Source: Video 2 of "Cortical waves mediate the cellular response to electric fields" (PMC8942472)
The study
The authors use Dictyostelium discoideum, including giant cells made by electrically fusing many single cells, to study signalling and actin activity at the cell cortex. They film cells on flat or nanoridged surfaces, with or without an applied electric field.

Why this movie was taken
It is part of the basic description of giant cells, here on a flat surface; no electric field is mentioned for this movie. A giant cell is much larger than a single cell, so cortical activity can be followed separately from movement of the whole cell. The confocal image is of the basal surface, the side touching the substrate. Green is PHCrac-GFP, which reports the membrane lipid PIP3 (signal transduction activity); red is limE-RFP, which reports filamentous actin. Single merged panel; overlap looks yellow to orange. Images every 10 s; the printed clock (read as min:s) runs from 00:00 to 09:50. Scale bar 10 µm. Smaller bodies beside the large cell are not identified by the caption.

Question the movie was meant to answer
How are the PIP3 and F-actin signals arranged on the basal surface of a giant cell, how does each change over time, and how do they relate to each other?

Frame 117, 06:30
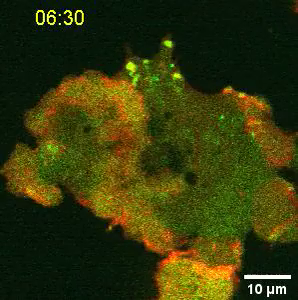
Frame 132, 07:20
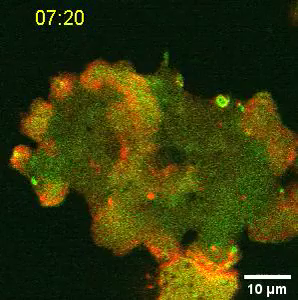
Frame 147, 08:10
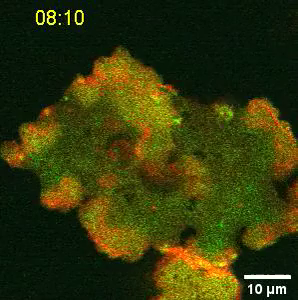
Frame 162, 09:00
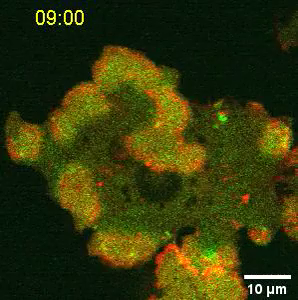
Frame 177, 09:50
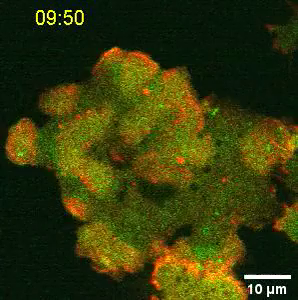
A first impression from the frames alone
LimE-rich, PHcrac-poor islands lie over presumed vacuoles. Seen: at 07:50-08:10, the strongest interior LimE-rich, PHcrac-poor islands coincide with the dim round body, which reappears in the same place by 08:40, and with a neighbouring small round area. The smaller round area also looks LimE-biased earlier (about 02:10-04:10), and the large body sometimes has a faint LimE-tinted centre inside a dark annulus (03:20-05:00). Inference: a vacuole near the base would displace cytosolic PHcrac and leave cortical LimE, shifting the ratio without any change in PIP3 timing. Alternatively, the closely apposed organelle may locally change lipid turnover or carry its own actin. This matters because notes use these islands as the clearest evidence that F-actin outlasts PIP3.

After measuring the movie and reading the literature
Dark bodies exaggerate actin-without-PIP3 patches
In one giant amoeba, patches where actin seems to lack its lipid signal lie over dark round bodies that lower the background light; this lowered background explains most of the mismatch over two bodies, but a smaller shortfall of the lipid signal remains unexplained.

The first reader saw LimE-rich, PHcrac-poor islands over round bodies at 07:50-08:10. They are there, in one cell. At 470 s LimE is about 2.0 times the quiet level over the large body and 1.9 times over the small one, while PHcrac is 0.74 and 0.71. Both sites are dark discs in PHcrac alone. Island pixels fall in dark-body zones 2.3 times more often than wave coverage predicts, though about two thirds lie outside them. The small body is an island in 48% of the 60 distinct images. The large body shifts during the wave, and its paler centre is paler in both channels, so it is not a LimE tint.

Is PIP3 really missing there? The strictest test I could run gives a mixed answer. I separated the images used to find bodies from those used as baseline, required the body before and after the wave, and matched LimE increment. In 4 of 7 passages, covering both named bodies, the PHcrac rise was below expectation; for the large body 0.50 against 0.70, then 0.40 against 0.48 as the wave faded. In 3 of 7, elsewhere, it was above. An earlier, looser test suggested no deficit at all, but it is biased when a body arrives after the wave.

The larger effect is still the floor. Quiet PHcrac is about 0.5 at body sites and 1.04 elsewhere, and at the upper large-body site both reporters fall to about 0.3. That gap is roughly two thirds or more of the shortfall in the four low passages. So a body next to the basal cortex, probably by excluding cytosol, makes an ordinary wave look PIP3-free; the mechanism is inferred, and vacuole identity is untested. The residual could come from the body moving down during the wave, extra F-actin, or less PIP3; one movie without z-stack or volume marker cannot tell these apart.

The small body is the best candidate for its own actin: its rising increment ratio is low in every bin (0.33-0.41 against 0.55-0.67), and LimE patches move in its disc at 120-280 s. Passing puncta and waves confuse this, and on the fall its large increments match other sites. F-actin on Dictyostelium post-lysosomes is known.

Sites without bodies also show late LimE, so F-actin outlasting PIP3 does not rest on these islands. No other opened movie has a comparable body with both reporters, and the text and figures examined do not mention it. The practical message is to mask bodies or use local baselines.

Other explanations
1. Ordinary LimE-rich wave rear (about 75% contributes; not exclusive). FOR: non-body sites show a median 24 s LimE lag over 506 block events, and their increment ratio falls from about 0.6 rising to 0.37 falling. AGAINST as sole cause: island frequency 82% vs 9% at matched phase and LimE level.
2. Body-associated F-actin at the small body (about 45%; 1 body). FOR: rising increment ratio 0.33-0.41 vs 0.55-0.67 in all six strict and loose bins; LimE patches of r 1.5-1.9 with g 0.55-0.69 recur and change position in its disc from 120 to 280 s. AGAINST: for large increments on the fall it equals non-body values (0.34 vs 0.37 and 0.33 vs 0.38); red puncta at 140-160 s and adjoining waves from 240 s contribute; LimE may be in the cortex below.
3. Local reduction of PIP3 (about 15%, raised after). FOR: the residual in 4 of 7 passages. AGAINST: absent or reversed in 3 of 7; body height and extra LimE are not excluded.
4. Noise, compression or display scaling (<5%). AGAINST: discs persist for minutes in separate channels at 20-44 px.

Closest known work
Nearest: PMC2851664 (passages opened): actin waves at the border of PIP3-rich areas, coronin at the back; the same architecture. The passages read do not treat organelles above waves.
PMC8942472 (source, opened): same movie; coordination and LimE rims; bodies not mentioned.
PMC5450189 (passages opened): F-actin and Arp2/3 on Dictyostelium lysosomes and post-lysosomes, peaking at exocytosis; a precedent for the small body, without cortical waves or PIP3 in the passages read.
PMC7262877, PMC11079865, PMC8479871 (abstracts only): vacuole size; geometry guiding PIP3 waves.
Left as new: only the measured caution that islands over bodies overstate PIP3 loss, and an unexplained residual at two bodies in one cell.

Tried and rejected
- Pure displacement as the whole explanation: withdrawn after the split-half, two-sided, increment-matched test.
- Loose increment and lag tests as decisive evidence: body selection and baseline shared images, and a body arriving after the wave inflates both increments. With a cell-wide baseline the lag was longer at bodies (30 vs 23 s), with local baseline shorter (15 vs 24 s); not repeated with the strict mask.
- Wider strict window (250 s): bodies other than the small one 0.45 vs 0.59, 0.49 vs 0.55, 0.16 vs 0.37, 0.33 vs 0.38; all four point low, one clearly.
- First whole-field overlap including neighbouring cells: replaced.
- LimE-specific centre of the large body: rejected.
- Dark-body detector in Video 6: rejected by eye.
- Wave edge following the large body at 530-550 s: noted, not tested.

